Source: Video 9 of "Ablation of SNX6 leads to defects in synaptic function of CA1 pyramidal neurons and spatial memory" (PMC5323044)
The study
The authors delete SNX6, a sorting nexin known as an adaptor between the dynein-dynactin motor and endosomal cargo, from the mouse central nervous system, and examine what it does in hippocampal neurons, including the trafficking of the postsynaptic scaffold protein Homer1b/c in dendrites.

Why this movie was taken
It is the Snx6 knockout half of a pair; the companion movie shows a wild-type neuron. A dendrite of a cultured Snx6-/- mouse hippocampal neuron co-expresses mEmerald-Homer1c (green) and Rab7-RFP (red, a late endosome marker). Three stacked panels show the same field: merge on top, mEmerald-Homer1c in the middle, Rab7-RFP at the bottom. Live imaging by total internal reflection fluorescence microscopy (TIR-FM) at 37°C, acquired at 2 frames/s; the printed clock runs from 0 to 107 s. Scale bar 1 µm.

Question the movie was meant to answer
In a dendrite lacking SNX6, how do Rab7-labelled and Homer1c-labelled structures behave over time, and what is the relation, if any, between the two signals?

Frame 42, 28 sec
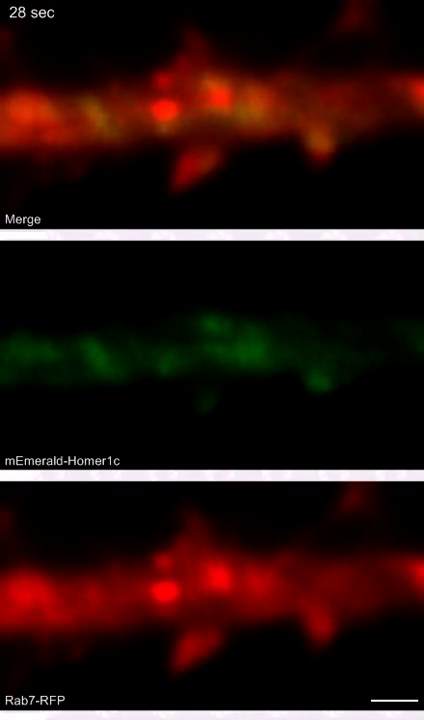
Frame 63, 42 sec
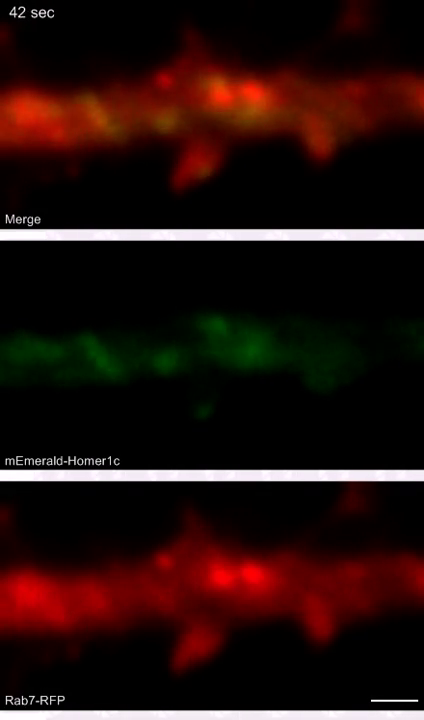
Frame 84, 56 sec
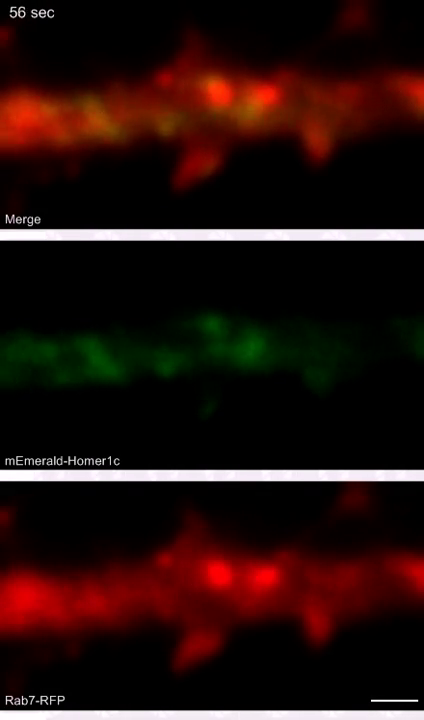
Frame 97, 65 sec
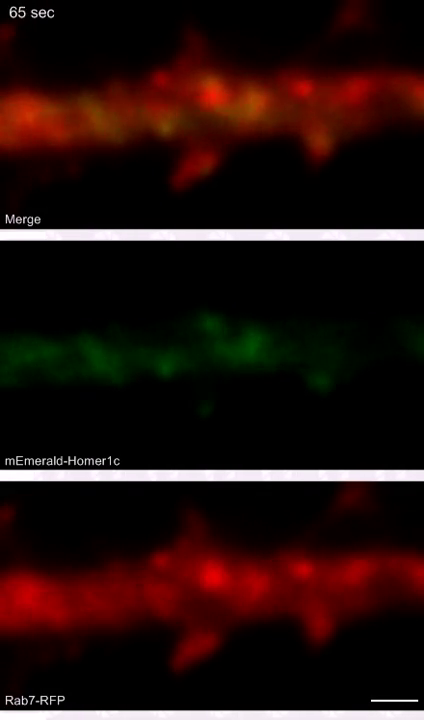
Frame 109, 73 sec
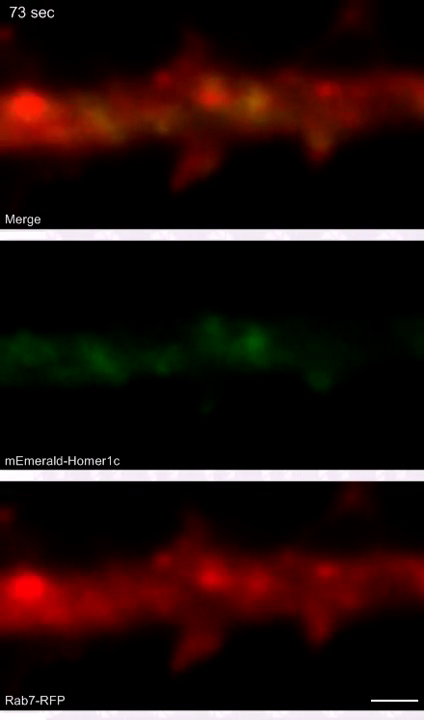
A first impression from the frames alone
Two Rab7 runners use the same marginal route and end outside the shaft outline, which suggests a separate thin neurite. Seen: the fast endosome (about 19-24 s) and the slower one (about 74-94 s) both run in the same direction along the lower edge between the two protrusions. Both cross the base of the large protrusion and slow below the upstream shaft. At 88-94 s the second spot clearly lies outside the main Rab7 outline, where faint Rab7 is present from the start. Neither pauses to enter a protrusion. Inference: the lane could be a thin process, perhaps an axon or dendritic branch, lying against the dendrite. If so, the fastest run may not be dendritic transport at all, and the shared direction could reflect uniform microtubule polarity in an axon. A peripheral microtubule bundle inside the dendrite is the main alternative. This matters because these are two of the three long runs used to argue that dendritic late-endosome transport persists without SNX6.

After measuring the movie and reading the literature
Moving endosomes slant out of the dendrite outline
In one movie of a neuron lacking SNX6, two late endosomes run the same way along similar slanting lines across the lower half of a dendrite, and one of the two ends clearly outside the visible shaft, at a faint structure that may be a side branch, another cell's extension, or a dim part of the dendrite itself.

The test that would settle this, a membrane fill with dendrite and axon markers, cannot be run on these files. Whether a separate neurite is present is therefore untested.

Late endosomes travel on microtubules, and the source paper uses Rab7 movies as a contrast: without SNX6, late endosomes keep moving. The first reader suggested that two long runs in this knockout movie might not be in the dendrite.

Both runs are real. After removing repeated frames, each path stands far above the same path tested at other times or reversed. Both start at the right border beside a bright endosome and move left, the first at up to about 1.9 um/s, the second mostly at 0.3-0.9 um/s before slowing.

The description needs three corrections. The routes do not follow the lower edge: 2 of 2 are nearly straight and slant from about 0.35 um inside the half-maximum edge outward. Only 1 of 2 ends clearly outside, at 0.5 um; the other reaches 0.19 um, within blur. And the routes coincide only on the right, separating by 0.32-0.47 um upstream, well above the localisation error of about 0.04 um.

Where the second endosome ends, static faint Rab7 is present from the start. I put about 60% on it having entered a thin process: about 35% a crossing neurite, 25% a branch. Several measurements go against this. The first run stays at the shaft, the routes diverge, no process is visible on its own further right, and the second endosome, brightest just outside the edge, dims to 17-26 units where it is farthest out and finally turns back toward the shaft. A dendrite wider than its TIR-FM footprint remains a strong rival.

The axon-polarity argument is weak. Two runs are few, and bundles of like polarity (PMC5746200) and a peripheral microtubule shell (PMC8416025) exist inside dendrites. A third leftward runner on the upper side seems to shift toward the centre at about 0.9 um/s, but it was linked by eye and not tested against controls.

No exit was seen in 2 of 2 other movies analysed: wild-type Video 8 shows edge-hugging movement and faint outside processes, and Video 6 is a weak test. The paper pools hundreds of Rab7 structures (52.7% motile in knockout, 55.1% in wild type) and I found no routes and no MAP2 stain for these movies. The nearest paper opened, PMC10035078, describes bidirectional dendritic late endosomes. What is left is one event in one movie: a caution about compartment assignment, not new biology.

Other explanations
(1) Side branch or filopodium (about 25%). T2 leaves on oblique dendritic microtubules into a branch attached upstream. For: the routes diverge gradually from a common entry beside a bright endosome; T1 remains at the shaft. Against: T2 runs almost straight from inside to outside, though this rival also allows that. No test here separates it from a crossing neurite.

(2) Both runs wholly inside the dendrite, the TIR-FM footprint underestimating its width (about 35-40%). For: T1 stays at the edge; T2 dims as it moves outward; edge-hugging movement is seen in wild type. A third leftward runner T3 (u66-u73, x 320 to 31, about 0.9 um/s) appears to start at a resident endosome and shift from the upper side toward the centre. T3 was linked by eye, is broad (sigma about 10-14 px) and was not given the time-shift test. Against: T2 peaks in brightness already 0.2-0.3 um outside; its route does not follow the edge.

(3) Noise, drift, compression or repeated frames (<2%): against, checks.

(4) Axon polarity from shared direction: 2 of 2 same-direction runs are too few, T3 is also leftward on another route, and a central endosome steps rightward. The cell-body side is unknown. Untestable.

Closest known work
Nearest opened: PMC10035078, a commentary on Rab7 late endosomes in dendrites, about 50:50 anterograde and retrograde, dynein dependent. Same: cargo and compartment. Differs: nothing on routes, outline or crossing neurites. Its primary paper PMC9172292 could not be opened.
PMC8416025 (passages opened): dendritic microtubules have an acetylated core and a tyrosinated shell near the membrane; supports a peripheral track, no late endosomes leaving the outline in the passages read.
PMC5746200 (passages opened): dendritic bundles of like polarity locally bias transport, so same-direction runs in a dendrite are expected; axons are uniform.
One search for thin neurites or axons mistaken for dendrites found nothing on point.
Left as new: one T2-like exit in one movie, a caution about compartment assignment rather than a mechanism.

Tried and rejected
Temporal-median subtraction without removing repeated frames was dominated by brightness changes. Log-contrast localisation pushed dim spots outward on the edge gradient; replaced by gain-corrected fits and injection tests. A possible rightward mover along the lower left edge at about 65-75 s could not be tracked consistently; if real, it would count against a one-way lane. The green/red ratio is uninformative because green is clipped. My first version said T2 was bright 0.5 um outside and that T3 is certainly dendritic; a check shows T2 dim at that distance, and T3 was not tested, so both are withdrawn.

